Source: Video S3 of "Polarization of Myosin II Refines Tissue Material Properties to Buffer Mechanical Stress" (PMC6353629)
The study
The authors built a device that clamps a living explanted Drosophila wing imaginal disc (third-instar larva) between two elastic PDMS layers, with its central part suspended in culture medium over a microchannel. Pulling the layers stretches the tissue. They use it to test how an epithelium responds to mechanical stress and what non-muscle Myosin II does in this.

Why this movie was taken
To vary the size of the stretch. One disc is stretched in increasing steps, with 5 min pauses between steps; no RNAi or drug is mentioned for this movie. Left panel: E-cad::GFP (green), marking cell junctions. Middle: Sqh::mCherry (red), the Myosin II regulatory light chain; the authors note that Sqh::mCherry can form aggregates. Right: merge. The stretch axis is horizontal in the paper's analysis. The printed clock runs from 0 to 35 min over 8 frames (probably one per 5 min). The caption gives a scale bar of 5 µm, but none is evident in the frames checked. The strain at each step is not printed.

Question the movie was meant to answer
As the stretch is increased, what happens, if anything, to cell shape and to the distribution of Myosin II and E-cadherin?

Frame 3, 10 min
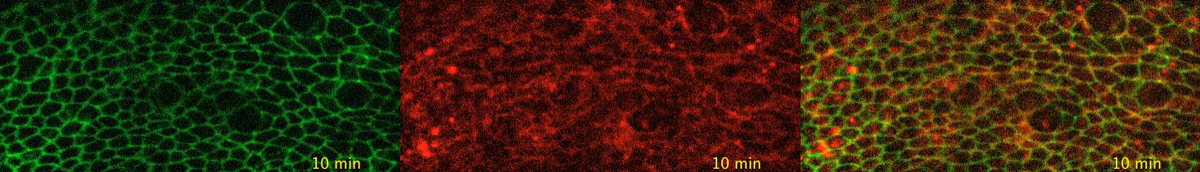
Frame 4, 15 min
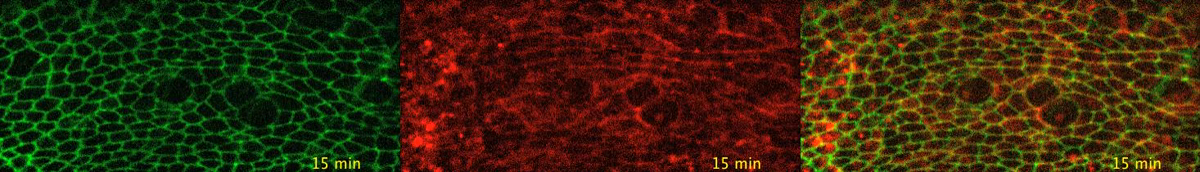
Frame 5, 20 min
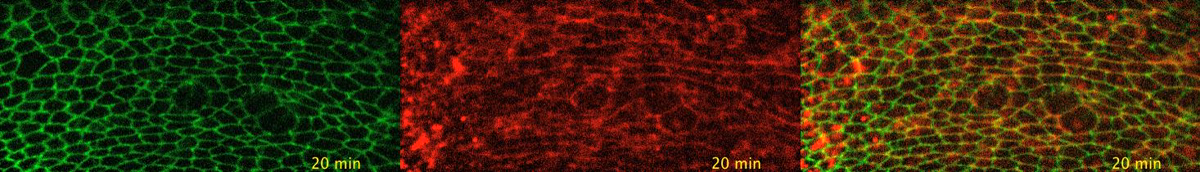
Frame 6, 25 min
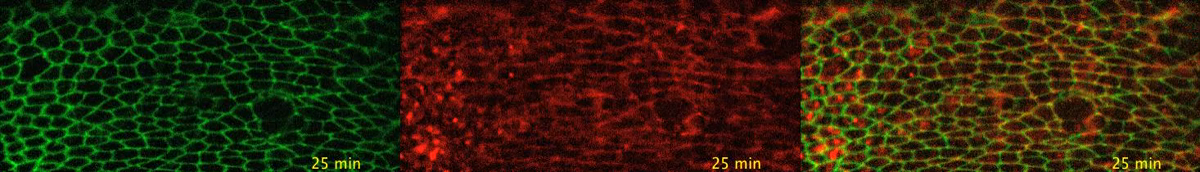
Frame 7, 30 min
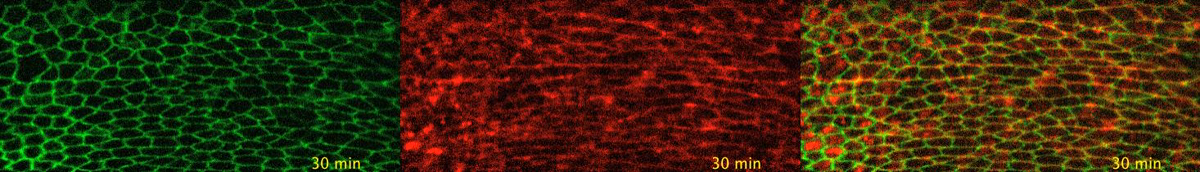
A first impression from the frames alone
Large round cells act as stiff inclusions that stretched neighbours bend around. Seen: ordinary cells elongate to about 1.5 times or more while these cells stay nearly round through 20 min. Adjacent cell rows and Sqh lines curve around them, and only the last one becomes oval by 30 min. Known: mitotic cells round up with a stiff, pressurised actomyosin cortex. Inference: mitotic cells could redirect load, concentrating strain and perhaps Myosin on their flanks and shielding cells at their poles along the pull. Mitosis would then act as a local, temporary disturbance of the stress field.

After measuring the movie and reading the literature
Swelling, probably dividing cells distort stretched neighbours
In one fly wing disc pulled in steps, five large cells that look about to divide stayed less elongated than their surroundings, and three of them visibly bent the adjoining cells around themselves, but Myosin did not gather on their flanks and the cells were not rigid.

Tests that would settle mitosis (a DNA marker), stress (ablation) and whether the pull matters (a time-matched unstretched disc) cannot be run here, and the two other testable movies gave no clear repeat.

When the disc is pulled in steps, ordinary cells lengthen: median aspect ratio rises from 1.41 to 1.94. Five large round cells lag. In frames 3-5 all five, in 12 of 12 cell-frames, are less elongated than the local background, although ordinary scatter is wide and only two cell-frames stand clearly beyond one standard deviation. They are not rigid: aspect ratio is 1.3-1.4 at 20 min, and the paper's own landmark cell in Fig 2A becomes oval.

They are probably mitotic. All four that can be followed enlarge, and two become rounder between steps while tissue strain rises, which passive resistance cannot do. One (A) ends as two small cells with a Myosin bar between them; the pair is replaced by smaller cells; the other two cannot be followed to division. The last cell's oval shape precedes its replacement and may be anaphase rather than yielding.

Neighbours do bend around them. Cells in the first ring are elongated tangentially, pooled, in frames 2-6 and not in frame 1. Individually this is significant for 3 of 5 cells (A, B1, B2), which include a touching pair; D and E show only the same direction. Frames 3-4 survive leaving out any cell; frames 2 and 5 do not.

The proposed load pattern is only partly borne out. Cells at the two ends along the pull are less stretched than background at 10 and 15 min when pooled (p=0.006 each), but only 1 of 5 cells is significant alone at those times. Flank cells are not over-stretched as a group, and Myosin is not enriched on flanks: 0 of 10 cell-frames significant, 7 of 10 leaning the other way. Relief at the ends suits expansion better than a stiff inclusion, by elementary elasticity, but neither pressure nor stiffness was tested.

The source paper displays such cells (Fig 2A, 2G, S2A, S2C') without analysing them. The core is in print: mitotic cells staying spherical in stretched monolayers and deforming neighbours, and compression from dividing neighbours in the fly embryo. What is left as new is an angular neighbour map from five cells in one stretched disc: a modest new case of a known kind.

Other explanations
(1) Passive rigid inclusion as the sole cause, ~10%: for, 5 of 5 less elongated than background, and D and E show no significant wrapping; against, cells change shape and area (A, B1 actively rounder; B2 AR 1.15 to 1.40) and poles are pooled-low. (2) Dying, extruding or non-epithelial round cells, ~5%: against, enlargement in the E-cad plane and small paired cells after A. (3) Chance, focus, uneven strain or segmentation at blurred contours, ~5% for own shape, ~15% for the neighbour pattern: against, random-cell null and leave-one-out at frames 3-4; for, 2 of 5 cells show nothing significant and other movies do not confirm. (4) Last oval shape = yielding to the pull rather than anaphase elongation: cannot tell; apparent daughters within 5 min favour anaphase (~65%, 1 cell).

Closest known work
Nearest opened: PMC7423972, review: under constant stretch of a monolayer interphase cells elongate while mitotic cells stay spherical (citing Wyatt et al 2015), and rounded mitotic cells deform interphase neighbours in vivo. Same phenomenon; primary paper not opened (not returned by). PMC11165716 (opened): Drosophila embryo, compression by dividing neighbours reshapes focal cells and turns their divisions; no imposed stretch. PMC5460904 (opened): wing-disc mitotic rounding modelled as pressure-driven apical expansion; no stretch. PMC4696517, PMC7132200 (abstracts only): outward rounding force; E-cad loss at mitosis. Left as new: only the angular neighbour map around rounding cells in a stepwise-stretched wing disc, from 5 cells.

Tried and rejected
Sqh enrichment on flanks: not found (0 of 10 cell-frames significant). Flank over-elongation: not found pooled, 1 of 11 cell-frames individually. Cell size as the cause: rejected. Raw flank-minus-pole per cell: mixed, 5 of 10 testable cell-frames in frames 3-5 at <=0.05, with D and B1 frame 5 reversed; pooled background-subtracted difference significant only at frame 3 (p=0.027; frame 4 0.077, frame 5 0.24). Second-ring wrapping: p 0.003-0.023 in frames 2-5, absent frames 6-7. First segmentations clipped round cells and were discarded for them. Replication in mmc5/mmc6 not achieved.

